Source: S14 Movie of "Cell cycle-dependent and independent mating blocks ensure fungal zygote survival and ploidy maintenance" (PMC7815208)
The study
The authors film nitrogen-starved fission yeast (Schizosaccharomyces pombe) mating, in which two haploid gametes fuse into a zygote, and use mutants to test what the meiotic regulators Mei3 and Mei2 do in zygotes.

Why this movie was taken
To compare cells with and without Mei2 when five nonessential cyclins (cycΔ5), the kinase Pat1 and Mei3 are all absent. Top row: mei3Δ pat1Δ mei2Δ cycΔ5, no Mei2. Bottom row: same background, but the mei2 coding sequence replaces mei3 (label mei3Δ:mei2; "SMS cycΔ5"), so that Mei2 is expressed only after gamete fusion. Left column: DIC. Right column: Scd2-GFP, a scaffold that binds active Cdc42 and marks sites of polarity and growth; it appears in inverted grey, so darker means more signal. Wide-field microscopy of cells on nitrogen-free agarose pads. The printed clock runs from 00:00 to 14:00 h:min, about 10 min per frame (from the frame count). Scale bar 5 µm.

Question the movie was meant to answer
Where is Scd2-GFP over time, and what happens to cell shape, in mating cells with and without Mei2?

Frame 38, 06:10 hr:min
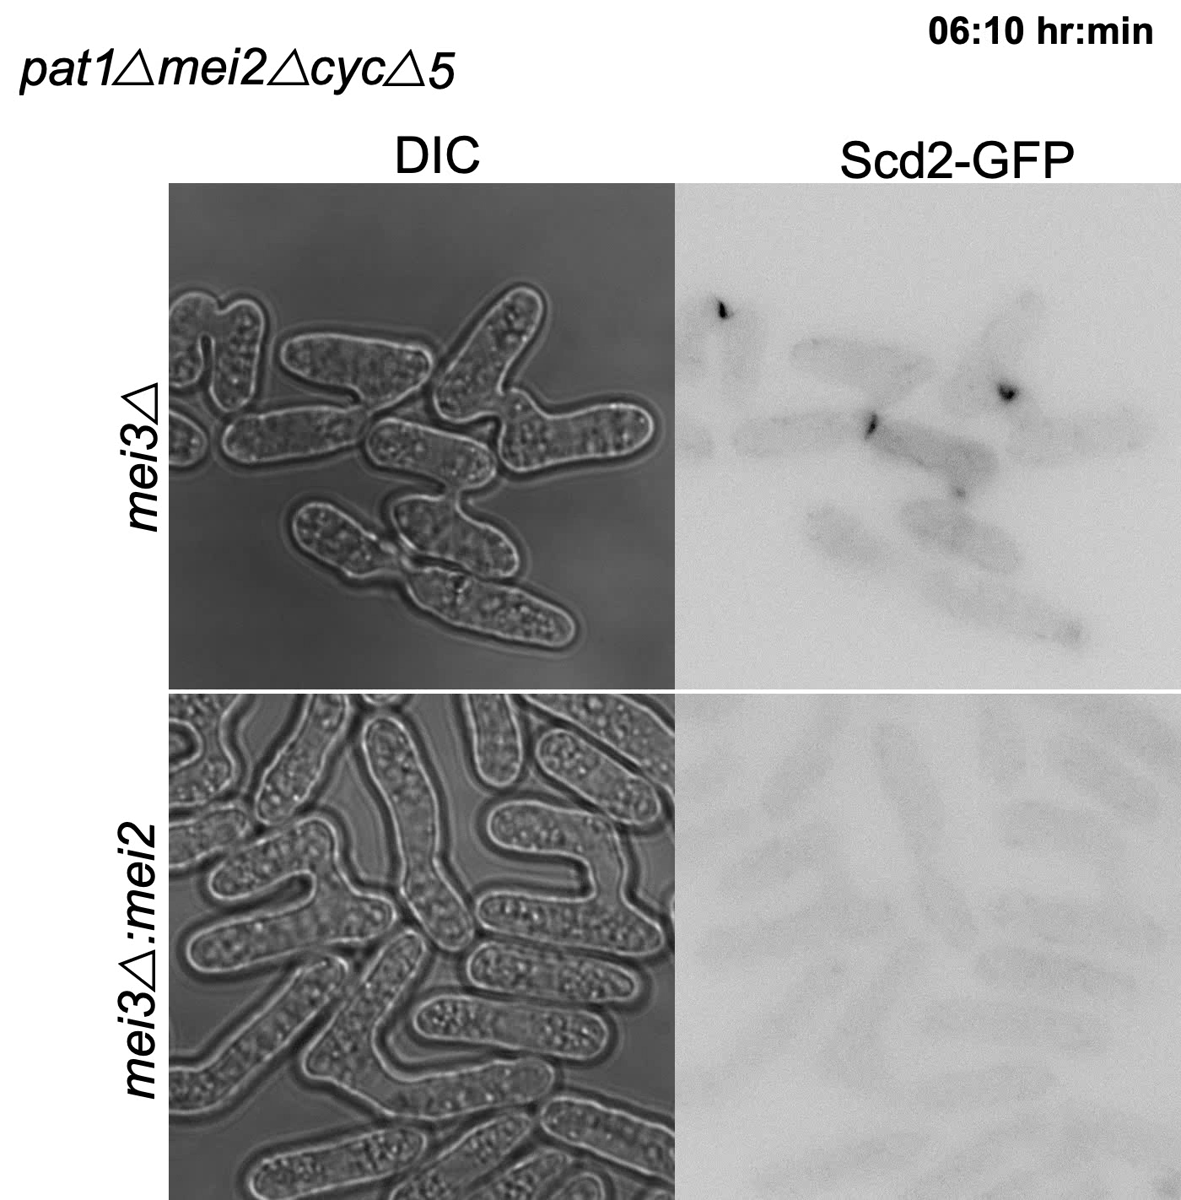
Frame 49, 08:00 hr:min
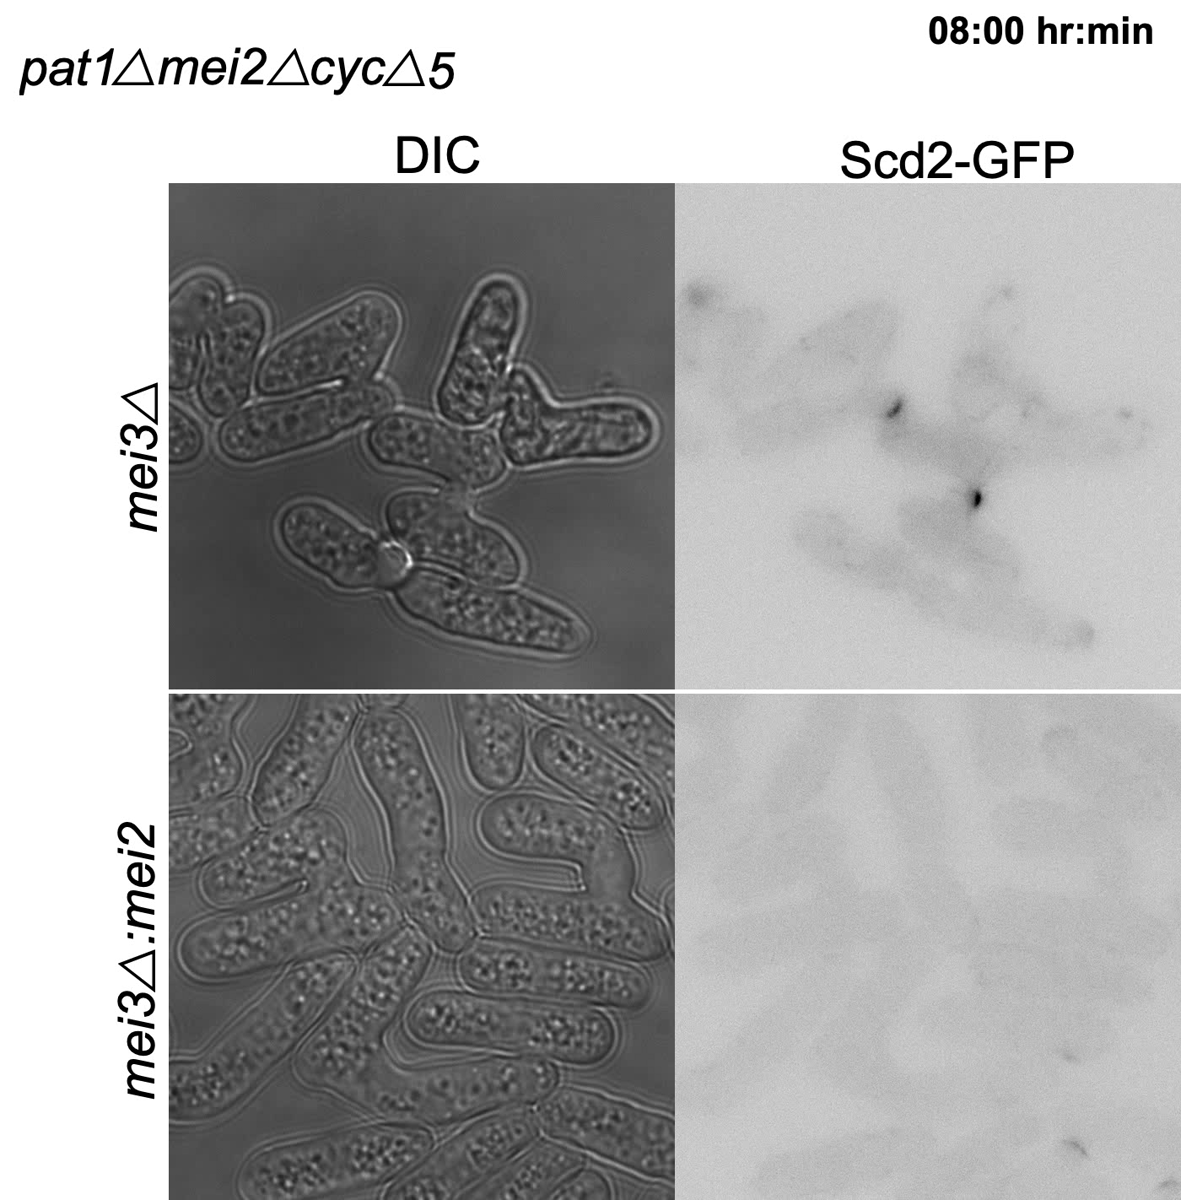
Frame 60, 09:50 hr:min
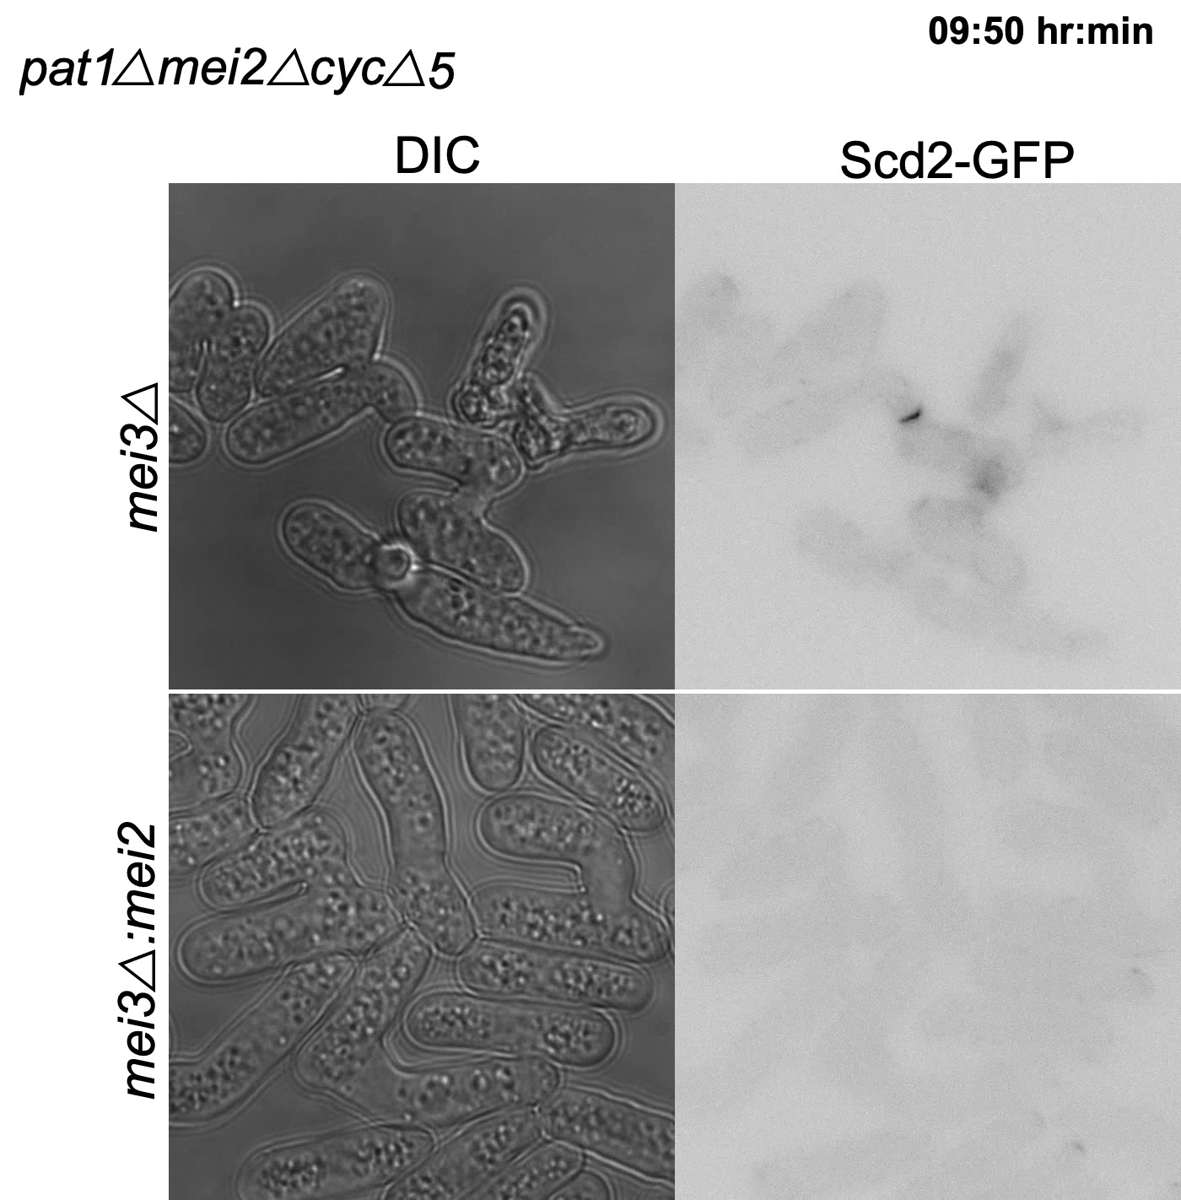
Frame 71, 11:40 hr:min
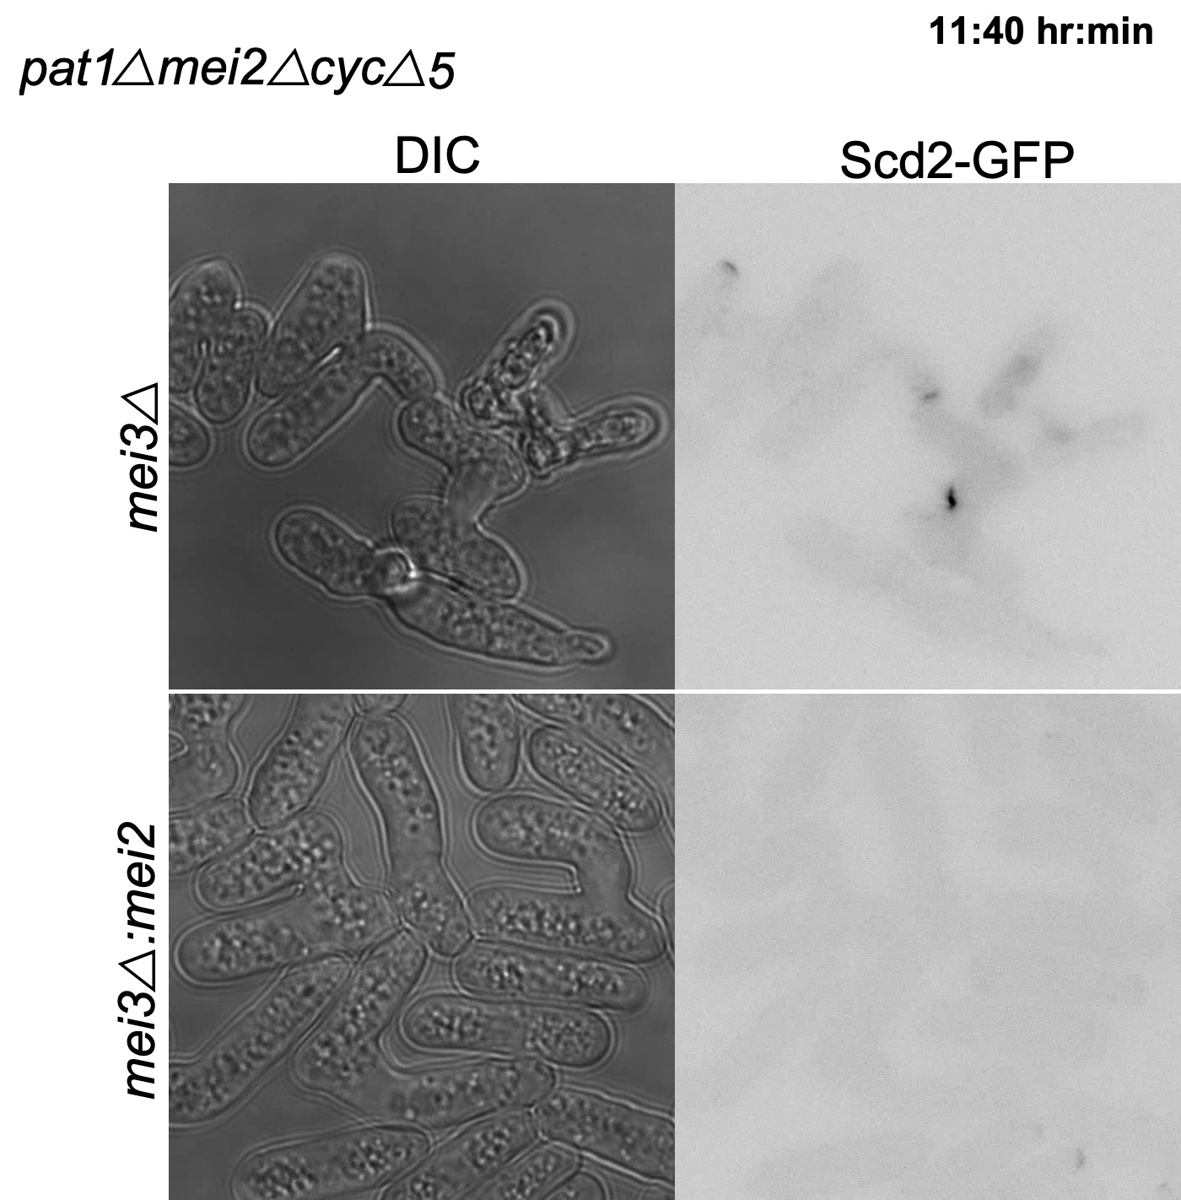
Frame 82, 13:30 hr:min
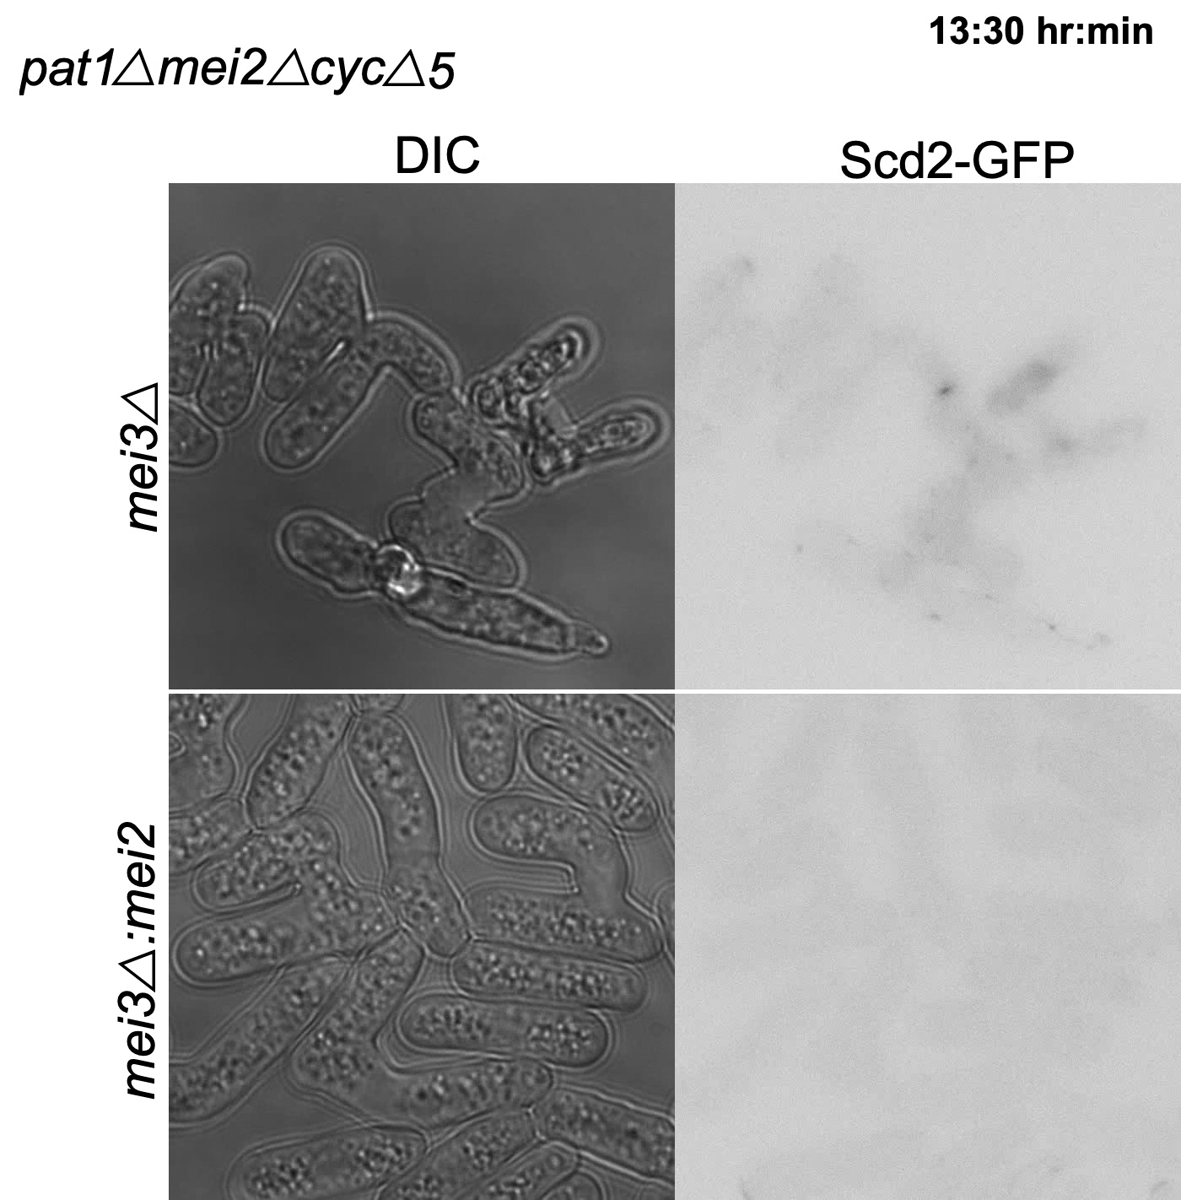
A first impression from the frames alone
A new zygote returns to the suitor rejected at first mating, then grows a tube toward it that stalls for hours without fusing. Seen: by 01:10 Scd2 at the three-cell contact had settled between two cells and nearly left the third. After those two probably fused, Scd2 turned toward the third between 04:40 and 05:20, while the third was still an unmixed gamete. From 07:30 a curved projection grew there with a Scd2 band at its tip until about 13:50. A boundary remained, although first matings in this field finished within a few hours of contact. Inference: a zygote carrying both mating types can court again almost at once, but engagement does not lead to fusion. The receiving side may not focus its own fusion machinery there because its main polarity zone is at its neck, or late starved cells may lack fusion capacity. Renewed mating is expected without Mei2; the return to the same neighbour and the long stall are the unusual parts.

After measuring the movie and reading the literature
Unblocked yeast zygote presses on neighbour without fusing
One fused yeast pair that cannot switch off mating grew an outgrowth from its join, pressed against a third cell it had touched before, and showed no measurable merging with it for hours; it looks like one failed example of the repeat mating the paper already describes.

First, what could not be tested. This movie has no Fus1, myosin or mating-type-specific marker, and both partners carry Scd2-GFP, so neither the cause of non-fusion nor the owner of the band can be shown. The mixing test fails after f72: by then the truly fused pair C-D is no longer separable from AB/C. The full sequence was seen in 1 of 4 zygotes wholly in view and in 0 of 3 other movies, each viewed in part.

Normally fusion of two gametes ends mating. Here Mei2, Mei3 and Pat1 are absent. Cells A, B and C met, and by f8 one Scd2 patch lay between A and B, off C. The A-B neck seems to open around f26-33. The patch slid onto the contact with C at f29-37, while C was still unmixed: its partner D held about half C's signal. A tube then grew from the A-B neck, 8 µm from the slit between the arms by f84. To f72, AB/C stayed at 0.51-0.55 while D/C rose from 0.54 to 0.78 on real fusion, and this held in both focus classes. A DIC boundary stays to the end.

Measurements against the reader's story: the patch left C at f39-42 and faced open medium at f46 before settling from about f48. C touched the neck throughout, so the tube did not travel to it; it pushed the cells apart. Some band losses are focus changes. Neighbouring zygotes did not do the same: the right-hand one, also adjoining C, sent its patch to the empty notch and lysed; the lower pair polarized a free pole; CD kept its neck patch.

Measurements against my own reading: the patch did lie on C twice, and in S13 both tubes followed looked continuous with a neighbour before lysis, one within about 2 h. A long contact is therefore not the usual outcome there. In the enlarged S13 case the receiver bulged toward the tube; C did not evidently do so. One case each cannot establish receiver engagement as the cause.

The paper (PMC7815208) already reports persistent patches, neck projections, failed attempts and 34% refertilization in this genotype. What is left as new is one cell group's contact history and long contact. I judge it a failed or unfinished refertilization attempt; directed return to a former suitor is unproven. A useful follow-up is to score contact-to-fusion time for zygote tubes across the authors' DIC films.

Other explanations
(1) Directed re-courtship of C, about 12-15%. For: patch on C at f29-37 and from about f48. Against: it left C at f39-46; C is the only cell at that neck; 1 of 4 zygotes; the adjacent zygote turned away from C. Compatibility is expected: the strains are h+ and h-, so C matches A or B in type and is opposite to the other.
(2) The receiver is not engaged because C is occupied at its neck with D; it can coexist with the best explanation, perhaps 40% as the reason for no fusion. For: strong C-D neck patch on many frames; no outgrowth from C is evident, whereas the enlarged S13 receiver bulged toward the tube. Against: n = 1 each; the neck patch varies with focus; both mating types carry Scd2-GFP, so the band cannot be assigned to one side.
(3) Late starved cells lack fusion capacity, about 20% as the reason. Against: S13 tubes look fused at about 8-10 h, though the clocks may differ.
(4) The band belongs only to C, under 10%: at f40-46 it lies off C on the AB bulge. A contribution from C later is open.
(5) Fusion occurred unseen: about 5% to f72; about 10% after, where the cytoplasm test fails.
(6) A and B never fused, about 5%: an open neck and a tube continuous with both arms argue against.

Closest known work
Nearest, opened: PMC7815208. Same: movie, genotype, persistent patch, neck projection, refertilization and failed attempts. Left as new: only this one group's contact history and its long contact without lysis or visible fusion. Its ref 4 (earlier re-fertilization report) did not come up in search and was not read. PMC6070293 (passages opened): in normal gametes the patch explores and stabilises toward a partner; accounts for moving and returning, not in zygotes. PMC9671092 (passages opened): fus1 mutant or chimera pairs fail to fuse or lyse, with foci leaving the contact; gametes with altered formin. PMC3718343 and PMC3797800: abstracts seen only.

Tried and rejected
A/B ratio to date A-B fusion: uninformative. Tube/C ratio: contaminated by the band halo, so AB/C was used. AB/C after f72 repeated with larger regions: cannot separate fused from unfused. GFP and DIC profiles to assign the band to one side: one unresolved peak. Band losses at f28, f30, f32 as biology: they track focus class. Right-hand and lower pairs as further re-courtship: no neighbour faced. Far-left pair: cut by the frame, not counted. S13 tubes as repeats of stalling: they look continuous before lysis. Literature searches for stalled refertilization or re-engagement: none found.

